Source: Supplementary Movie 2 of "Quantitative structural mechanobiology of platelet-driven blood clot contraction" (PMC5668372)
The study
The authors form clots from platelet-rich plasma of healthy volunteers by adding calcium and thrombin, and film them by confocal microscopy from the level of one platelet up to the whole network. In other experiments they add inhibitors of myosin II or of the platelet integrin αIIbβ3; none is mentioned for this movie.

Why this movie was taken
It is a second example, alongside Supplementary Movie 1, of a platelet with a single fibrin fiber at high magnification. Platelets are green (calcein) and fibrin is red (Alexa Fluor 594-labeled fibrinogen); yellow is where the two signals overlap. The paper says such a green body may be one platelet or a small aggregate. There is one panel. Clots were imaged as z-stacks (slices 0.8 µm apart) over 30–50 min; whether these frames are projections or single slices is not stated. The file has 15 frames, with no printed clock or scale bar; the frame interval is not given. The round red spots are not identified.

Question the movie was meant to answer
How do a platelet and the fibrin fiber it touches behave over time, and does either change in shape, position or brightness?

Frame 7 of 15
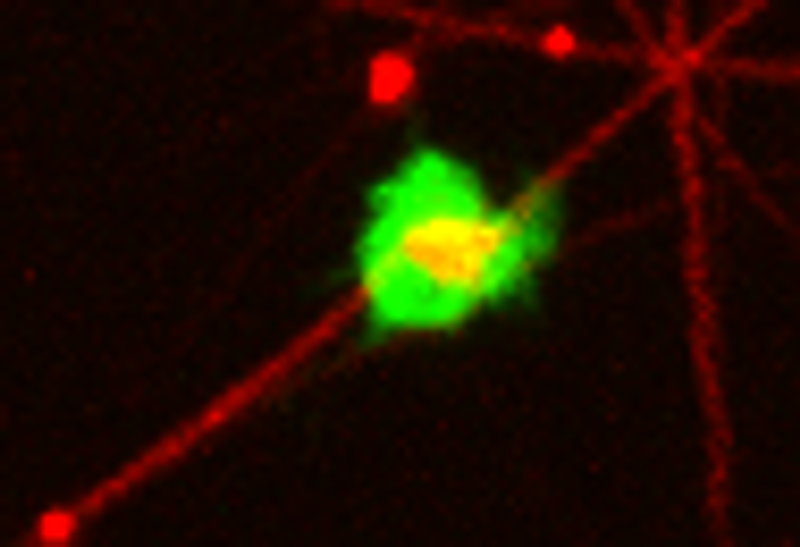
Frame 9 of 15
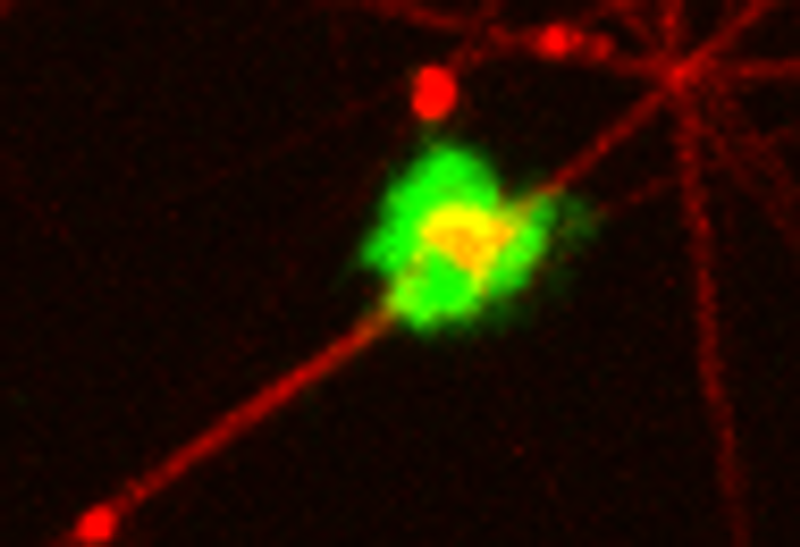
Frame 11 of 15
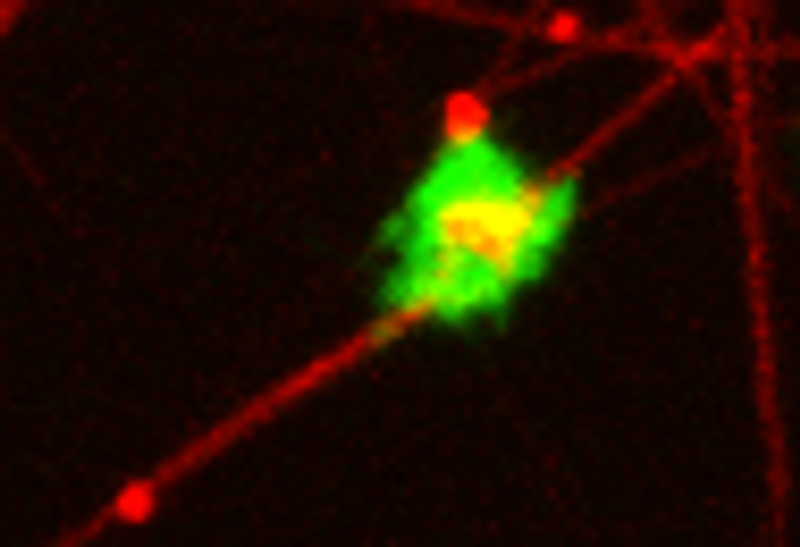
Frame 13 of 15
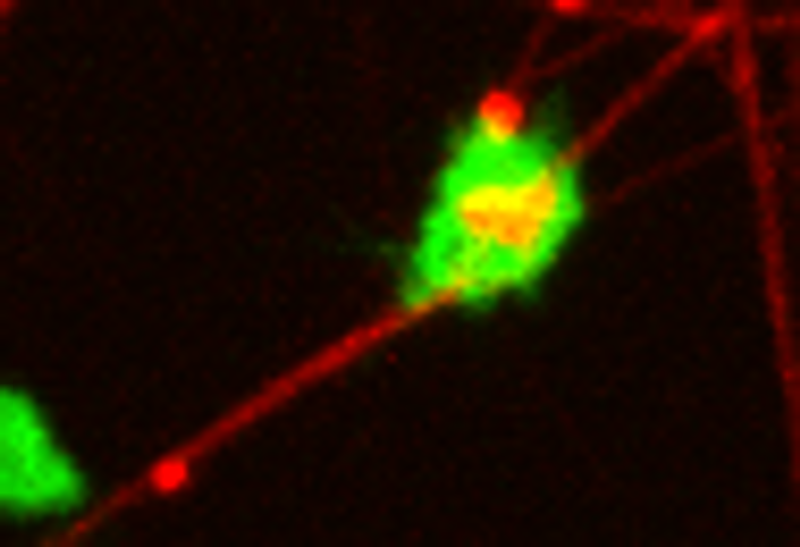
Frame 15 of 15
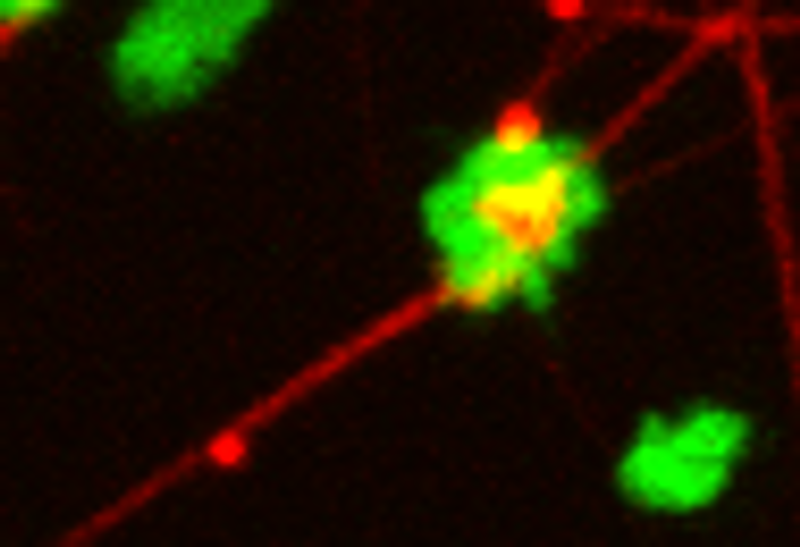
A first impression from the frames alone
The captured spot swings around the smaller spot at nearly constant distance, as if on a taut tether. Seen: by eye, the distance between the two spots falls until about frames 8-9. It then stays within a few percent while the line joining them turns steadily by about 40 degrees or more. From about frame 10 thin fibers run from the captured spot toward the smaller spot and the network near it. Inference: a slack fiber became taut, and the platelet then moves the spot along an arc set by a nearly inextensible tether. The platelet would then be loading a second fiber sideways, turning it more than stretching it. The notes mention tethers but not this geometry.

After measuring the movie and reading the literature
Captured fibrin spot is not tethered to neighbor
Two bright fibrin spots in a clot keep about the same on-screen distance while the line between them turns, but the thin fibers leaving the captured spot slide past the second spot, so that spot is unlikely to hold it on a taut tether.

Two limits come first. There is one pair of spots in one movie without depth data, and a simulation went against the simplest dismissal: a straight pass would look this flat in only 4-9% of runs, while a circle would in 12-71%.

The observation largely holds. The captured spot's distance to the smaller spot falls from about 190-200 px to 128 px at frame 9 and stays at 128-142 px for 7 frames, while the joining line turns from 24 to 70 degrees. The plateau starts one frame later than stated. Two thin fibers leave the captured spot from frame 1, not frame 10. Jitter is about 7 px per axis, and the smaller spot is cut by the image edge from frame 12.

The interpretation needs a fiber that runs from one spot to the other. Near the captured spot a fiber does lie on or close to the joining line in frames 10-15, 6 of 7 plateau frames; in frames 8 and 9 the line crosses background. But it is not one fiber. In frames 10-12 it is the shallow fiber or an unresolved blend, and in frames 13-14 the steep one.

The stronger evidence is where these fibers cross. Just below the transverse fiber, relative to the smaller spot, the steep fiber sits at -106, -58, -50, -35, -11, -3 and +12 px in frames 8 and 10-15, advancing in every resolved frame. The shallow fiber goes from -83 px in frame 8 to -12, +6 and +53 px in frames 10-12 (rows in a check agree for frames 10-15). The steep fiber is also seen beyond the transverse fiber in six frames up to frame 11. Neither fiber is anchored at the smaller spot while the distance is already constant.

What remains open is the end of the movie. The steep fiber could catch near the smaller spot from frame 13, where the image ends. The shallow fiber stays at about +40 to +53 px in frames 12-15 and turns, as if held between the smaller spot and the hub; closing up of the two fibers would look the same. Distance to the hub is also flat in frames 9-12, then falls by about 20 px, so constancy is not specific to the smaller spot.

The source paper already reports transverse pulling, re-orientation and bundling. Figs. 1-3 and the supplementary figures do not show this pair, and the other movies cannot test it. Seen: distances, angles, crossings. Untested: tension, force and depth. The proposed tether to the smaller spot is not supported.

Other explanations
Taut fiber from S1 to S2 throughout frames 9-15: about 5%. For: flat distance, circle favored. Against: no fiber on the line in frame 9, and both fibers slide relative to S2.

Fiber catches on S2 or close to it late (frame 13 on): about 10%. For: F1 on the joining line in frames 13-14. Against: its crossing still moves from -11 to +12 px. The image edge hides the end.

S1 held by the network elsewhere, for example F2 joining the transverse fiber between S2 and the hub: about 20%. For: F2's crossing stays at about +40 to +53 px in frames 12-15 while its angle rises from about 34 to 48-51 deg; S1-hub distance flat in frames 9-12. Against: S1-hub distance then falls about 20 px, F2 is seen beyond the transverse fiber in earlier frames, and zipping of F1 and F2 also turns F2.

Depth motion or slice choice may distort any of these; it cannot be separated without z-stacks.

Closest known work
PMC5668372 (opened, source): same transverse pulling, re-orientation and bundling of fibers toward a platelet. It does not track spot pairs or claim a tether. What is left as new: nothing established.

PMC10449797 (opened by keyword): model of platelets pulling fibrin, with clusters and strained bundles; no spot swing in the passages read.

PMC7374753 (search result only): fibroblast lateral protrusions swing to engage neighboring fibers; another cell, and the protrusion swings.

PMC7998474 (search result only): asymmetric forces and platelet distribution in clots.

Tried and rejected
Chance plateau from a straight pass: simulated, came out against my reading by about 3- to 8-fold. My first claim that fibers never match the joining line failed: they match or lie close in frames 10-15, so it was narrowed to frames 8-9. Edge clipping as the sole cause: rejected, the plateau exists with either S2 estimate and starts before clipping. Transverse slope in frames 13-15 of a check is a fallback of 15 deg, so those crossing positions are less exact; row peaks show the same trend. Cannot be run: 3D tracking, tether cutting.

